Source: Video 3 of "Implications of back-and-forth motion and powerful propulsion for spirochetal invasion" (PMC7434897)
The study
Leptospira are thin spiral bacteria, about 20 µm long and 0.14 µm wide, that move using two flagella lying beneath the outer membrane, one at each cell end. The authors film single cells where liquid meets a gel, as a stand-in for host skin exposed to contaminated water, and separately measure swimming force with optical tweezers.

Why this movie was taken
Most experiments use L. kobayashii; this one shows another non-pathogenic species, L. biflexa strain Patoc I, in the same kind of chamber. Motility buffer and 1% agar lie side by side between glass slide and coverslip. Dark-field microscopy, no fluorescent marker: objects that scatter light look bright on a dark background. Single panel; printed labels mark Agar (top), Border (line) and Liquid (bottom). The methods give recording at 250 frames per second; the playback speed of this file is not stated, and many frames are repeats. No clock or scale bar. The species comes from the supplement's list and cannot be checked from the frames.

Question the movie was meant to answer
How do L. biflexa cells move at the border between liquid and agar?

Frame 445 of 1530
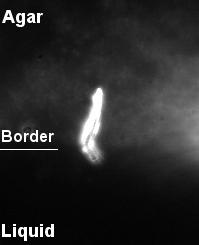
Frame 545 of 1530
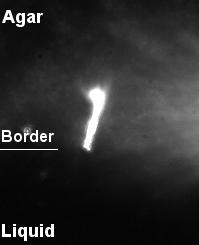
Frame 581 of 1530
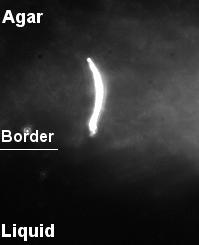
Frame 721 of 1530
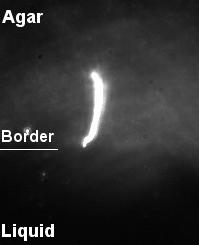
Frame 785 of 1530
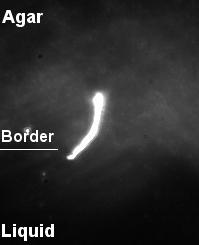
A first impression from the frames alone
A widened, haloed spot stays at one place in the gel while the cell slides through it. Seen: before frame 545 the agar-side tip repeatedly halts and swells at nearly the same place. When the cell finally passes it (568-699), the tip ahead is slender, but the body is widest there, with short side flares at 568 and a side halo at 581-699. Different body segments pass through, so the widening belongs to the place and not to one part of the cell. At 743 the retreating tip is back there, blunt and haloed. Inference: the route has a fixed obstacle, such as a constriction, a hump in depth or a gel-glass step. The cell first snagged there and then threaded through. This is more specific than a general gel-guided track.

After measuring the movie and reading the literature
Blurred spot marks the bacterium's depth, not a constriction
In one filmed Leptospira cell, a swollen, glowing patch that stays roughly in place while the cell slides through a gel is best read as the stretch of its path lying out of the microscope's focus, because it fades when the focus shifts and is missing when the cell settles again at the same stopping place.

Two tests this reading needs cannot be run: imaging the site in depth, and imaging it empty. Depth is therefore inferred, and the cause of the stop is untested. Everything in Video 3 concerns one cell.

The agar-side tip of this L. biflexa cell stops repeatedly at nearly one level: 294 of 390 slow frames lie in rows 84-96, over five visits, the last brief. When the cell slid through, the wide zone stayed roughly in place in 2 of 2 transits. The return is convincing, with slopes on tip position of 0.25 or less in all five windows. The entry is weaker: most windows give low halo slopes, but those starting at frame 565 give 0.65 (halo) and 0.72 (core), and intervals are wide. Once parked, the halo is a 20-pixel arc, and its peak lies 11-17 pixels from the widest core. "One spot" is too precise.

The blur is best explained by depth. In one refocus event, with the tip within four pixels, a stuck speck faded from 77 to 3-18, the agar end narrowed from 13 to 9.5 pixels and the rear widened from 5 to about 10; the tail became hollow rings. Focus drift muddles the entry but not the return, when the speck had recovered to 63 and the wide zone was still there.

Nor is the site always wide. After a pull-back and re-entry at frame 871, the tip sat at the same row with unchanged speck focus, yet its core fell from 11.5 to 8 pixels, and was 7.5 throughout the next visit. Swelling also appeared at rows 109 and 123. A constriction explains this poorly; a path sloping in depth, one of the first reader's options, explains it well. A hooked end turning could also contribute (Fig. 1B). Some measurements do not fit neatly: the front swelled to 17.5 pixels at 543-553 with the speck still blurred, and at 393-540 the cell looked short with a narrow front.

The extended blur does not recur in the other border movies. A held kink does, in 2 of 2: Video 1 within a few pixels for frames 1-960, and Video 2 with larger scatter for frames 180-700.

The source paper reports reversals and proposes trial-and-error search. I found no stop-site or depth map in what I read. Trapping in agar and defocus depth are known in other bacteria. What remains is a small new case and a caution: swelling at this border can be focus.

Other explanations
(a) Constriction widening the image: about 5% as cause of the blur; it may still cause the stop. For: 5 visits to the same rows. Against: same stop narrow after 871 at unchanged speck focus, refocus effect, 20 px arc, swelling at y 109 and 123.
(b) Bulge or material carried by the body: about 5%. For: inward slopes of 0.65-0.72 in windows starting at 565. Against: outward slopes 0.25 or less in 5 of 5 windows; body fraction changes both ways.
(c) Hooked or coiled end seen end-on: about 7% as the whole cause. For: Fig. 1B draws a hooked end, and it could explain tip swelling and the switch at 871 without a change of path. Against: mid-body widening at 568-715.
(d) Gyration smear: about 3%. Halo temporal sd/mean 0.02 against 0.04 at a control edge; frame averaging or file repeats could hide it.
(e) Microscope focus drift alone: about 5%. It contributes inward (speck 16 at 556-575, 40 at 577-600), but the speck is 63 during the outward transit, where the wide zone persists.
(f) Fixed bright scatterer in the gel: should persist at 873-1270 and does not. Saturation exaggerates all widths.

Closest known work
Nearest opened: PMC7434897 (source). Same behaviour, reversals and trial-and-error at the border; left as new is only the separation of a repeated stop from a focus-dependent blur in one cell.
PMC8837006 (Nakamura review, passages opened): repeated attacks on the interface with reversals before entry; no fixed-site blur in passages read.
PMC12205082 (passages opened): P. putida trapped in 0.25-0.3% agar, often leaving the way it came; different bacterium, softer gel.
PMC13188907 (passages opened): P. aeruginosa in soft agar, dark-field defocus rings calibrated to depth, pore trapping; same optics, no long cell threading a fixed site.
PMC6502825 (abstract only): E. coli hopping and trapping.

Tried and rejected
Row-by-row width mixes tilt with width, so widths were remeasured perpendicular to the midline. The first speck coordinates were wrong and discarded; a check uses corrected ones. The narrow transit windows were chosen after seeing slopes near 0.7, so a check reports 11 windows, including the unfavourable ones. The first Video 2 tracking switched cells after frame 380 and was redone. Cannot be run here: z-stack, imaging of the empty site, labelled agarose. Not done: duplicate-frame timing, so no speeds are given. Literature: 6 queries of open PMC titles and abstracts.

